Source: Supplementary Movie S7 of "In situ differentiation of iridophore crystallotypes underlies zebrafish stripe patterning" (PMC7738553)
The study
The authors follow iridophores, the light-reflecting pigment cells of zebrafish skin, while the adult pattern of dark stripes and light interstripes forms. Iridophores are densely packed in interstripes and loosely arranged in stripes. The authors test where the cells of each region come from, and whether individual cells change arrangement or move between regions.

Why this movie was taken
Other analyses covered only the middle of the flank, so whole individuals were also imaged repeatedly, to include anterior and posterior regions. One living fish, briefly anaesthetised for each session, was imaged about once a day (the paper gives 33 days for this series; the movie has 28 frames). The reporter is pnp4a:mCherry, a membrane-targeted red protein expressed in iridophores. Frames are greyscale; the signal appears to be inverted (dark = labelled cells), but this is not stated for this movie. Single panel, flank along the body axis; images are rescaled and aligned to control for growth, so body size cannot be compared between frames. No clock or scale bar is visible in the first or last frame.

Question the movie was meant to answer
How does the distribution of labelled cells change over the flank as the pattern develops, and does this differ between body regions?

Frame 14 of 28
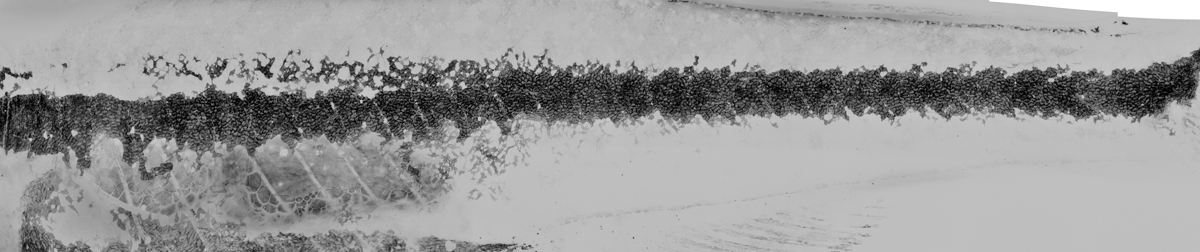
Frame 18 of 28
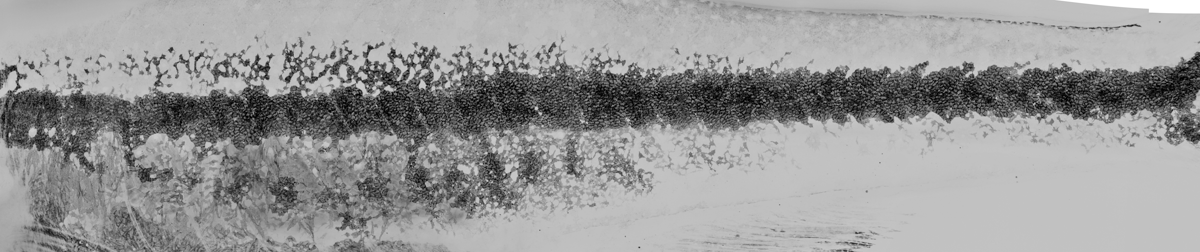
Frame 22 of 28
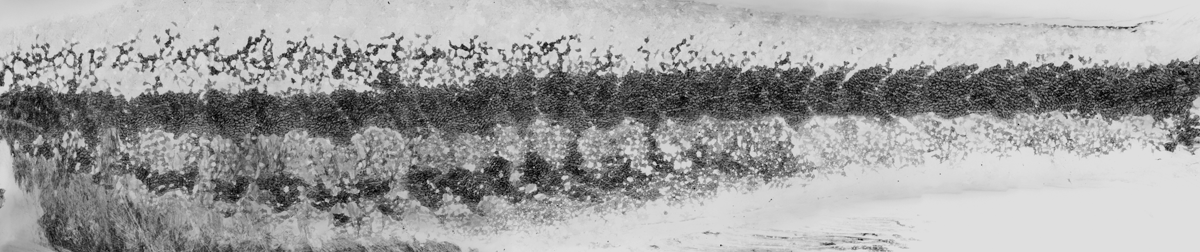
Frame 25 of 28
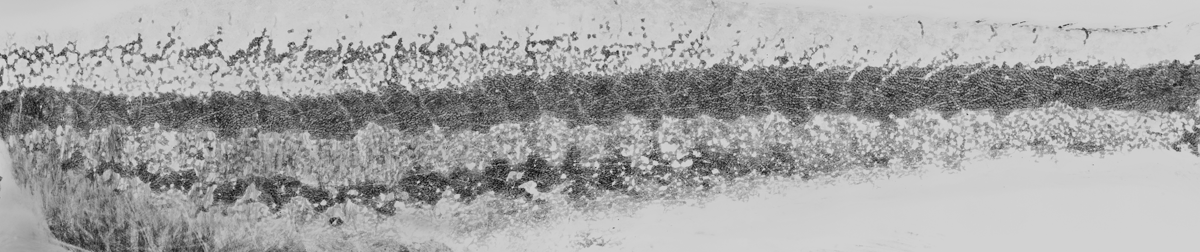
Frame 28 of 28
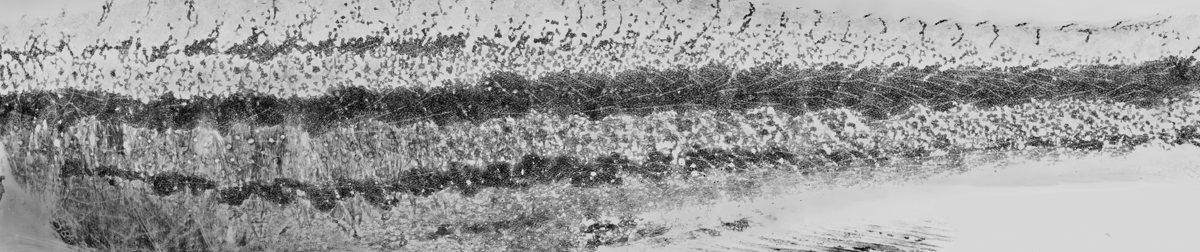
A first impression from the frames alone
Ventral interstripe starts as dorsoventral columns whose dorsal ends recede, leaving a straighter band. Seen: dense patches are taller than wide around frames 18-20, and several reach toward the first interstripe. By frames 25-28 their dorsal ends are paler or lost, and the packed cells form a more horizontal band. Inference: packing first follows a segmental, dorsoventral cue and a later signal along the body axis trims it, perhaps by loosening cells in the stripe. Two orthogonal cues acting in sequence would be informative. Rescaling and growth between the bands could exaggerate the apparent retreat.

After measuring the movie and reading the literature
Evenly spaced pigment patches become a straight band
In two young zebrafish, the second light band of the lower flank first appears as evenly spaced patches of packed reflective cells and becomes straighter within days; in one of the two the patches are upright columns whose upper ends lose their packing by a small amount.

Two tests the first reader's interpretation needs did not deliver. Alignment of the patches with septum-like lanes was tested and not supported in this fish (p 0.52-0.60) and only borderline in the second (p 0.040-0.056). Two successive signals, and the fate of individual cells, cannot be tested in daily images of one reporter.

Adult zebrafish skin carries light interstripes of packed iridophores between dark stripes, where the cells are loose. Behind the abdomen of this fish the second ventral interstripe begins as seven separate dense patches, about 40 px apart and fixed in place. Over frames 18-20, 13 of 17 patches are taller than wide at a strict density cut but only 7 of 17 at a looser one. Two of seven carry an obvious strand to the first interstripe; both strands are densest at frame 22 and then fade. By frame 28 the band's edges are much straighter, and tops at columns and between columns differ by 5.2 px instead of 15.7.

Is this only growing skin? Image texture, tracked daily, stretched 1-2 px between frames 23 and 27, whereas the dense edges separated by about 10 px. Column tops ended 2-6 px below their starting texture in 5 to 7 of 7 columns, depending on threshold; the first interstripe's edge above them withdrew 4-6 px. Expansion alone is therefore unlikely here. But earlier frames show no consistent recession, the shifts are small, frame 27-28 could not be registered, and the texture consists of the cells themselves.

In the second fish, Movie S6, spaced patches (43 px) and straightening repeat, but only 3 of 12 patches at the looser cut and 1 of 13 at the strict cut are taller than wide, and tops move -0.5 to +2.0 px relative to texture. There, gap filling and stretch dominate. Regular patches becoming a straight band is thus seen in 2 of 2 fish; upright columns with receding tops in 1 of 2, the one the paper calls a minority case.

The matching lane period in both fish makes a segmental cause possible, but self-organised spacing is not excluded. Ordinary boundary refinement suffices.

The paper reports the splitting of anterior dense patches in this fish and suggests flank expansion; it also shows dense regions receding when melanophores are induced. Segmental clusters merging into the first light stripe, with later border sharpening, are known. What remains new is the measured series in the second ventral interstripe, in two fish. Counting patches per myomere in more fish and photoconverting column tops would decide it.

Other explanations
(Overlapping shares.)
(a) Skin expansion or rescaling only: in S7 texture stretches 1.1-1.6 px while the gap above columns grows about 10 px at the standard cut (f23-27), so unlikely as sole cause there (about 15%). In S6 it explains most of the widening (stretch 3.3-6.2 px).
(b) Gap filling alone: main contributor in S6 (valley tops -2.4 to -8.0 px, 0/4 to 1/5 going the other way at the standard cut; but 3/5 go the other way in one half-height test). In S7 it does not account for fading strands and tops. About 30% as the dominant part overall.
(c) Two orthogonal signals in sequence (first reader): no test possible in these movies; about 10%.
(d) Self-organised spacing that resembles segment length: not excluded, since alignment was not shown; about 35%.
(e) Gain, focus, bleaching: per-frame normalisation and opposite mean motion at columns and valleys argue against; shifts are still threshold dependent; about 10%.
(f) Individual oddity: the paper labels this fish a minority case and S6 lacks upright patches; likely for column height and bridges.

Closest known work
Nearest opened: PMC4446668, Fadeev et al. 2015 (passages): iridophores of the first light stripe appear in segmental clusters and merge; dense cells sometimes spread too far, then form sharp borders; dense sheets in sbr mutants can retreat; 'smoothening of stripe boundaries' is mentioned with citations. Left as new: a regular patch series and its straightening in the ventral secondary interstripe, measured in two fish.
PMC7738553 (source, opened): splitting of anterior dense patches in this fish, and dense regions receding when melanophores are induced (Fig. 2d). Left as new: the series behind the abdomen and the small texture stretch there.
PMC6161917 (passages): imaging of the ventral secondary interstripe; nerve-associated progenitors; D. nigrofasciatus melanophores near vertical myosepta. No columns in the passages read.
PMC3667786 (passages): bnc2+ cells first lie along horizontal and vertical myosepta; no columns.
PMC6089994 (one passage): nothing relevant.
Frohnhöfer 2013 and Singh 2014, cited there for smoothing and patterned aggregation, were not available and not read; they may already show this.

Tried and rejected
Alignment of patches with septum-like lanes: tested and not supported in S7 (p 0.52-0.60), borderline in S6 (0.040-0.056). Septum detection over the swim bladder gave no stable period. First edge finder treated bridged columns as one run and misplaced the top, so a core-first version was used for registration. Texture tracking is poor for f27-28 in S7 (good share 0.46) and in S6 for f18-19 (0.42), f24-25 (0.47), f25-26 (0.26) and later; the S6 tests that include f24-25 are therefore weaker, and f27-28 in S7, where much flattening occurs, is not registered. Unlabelled holes were rejected as landmarks because they may be mobile melanophores.

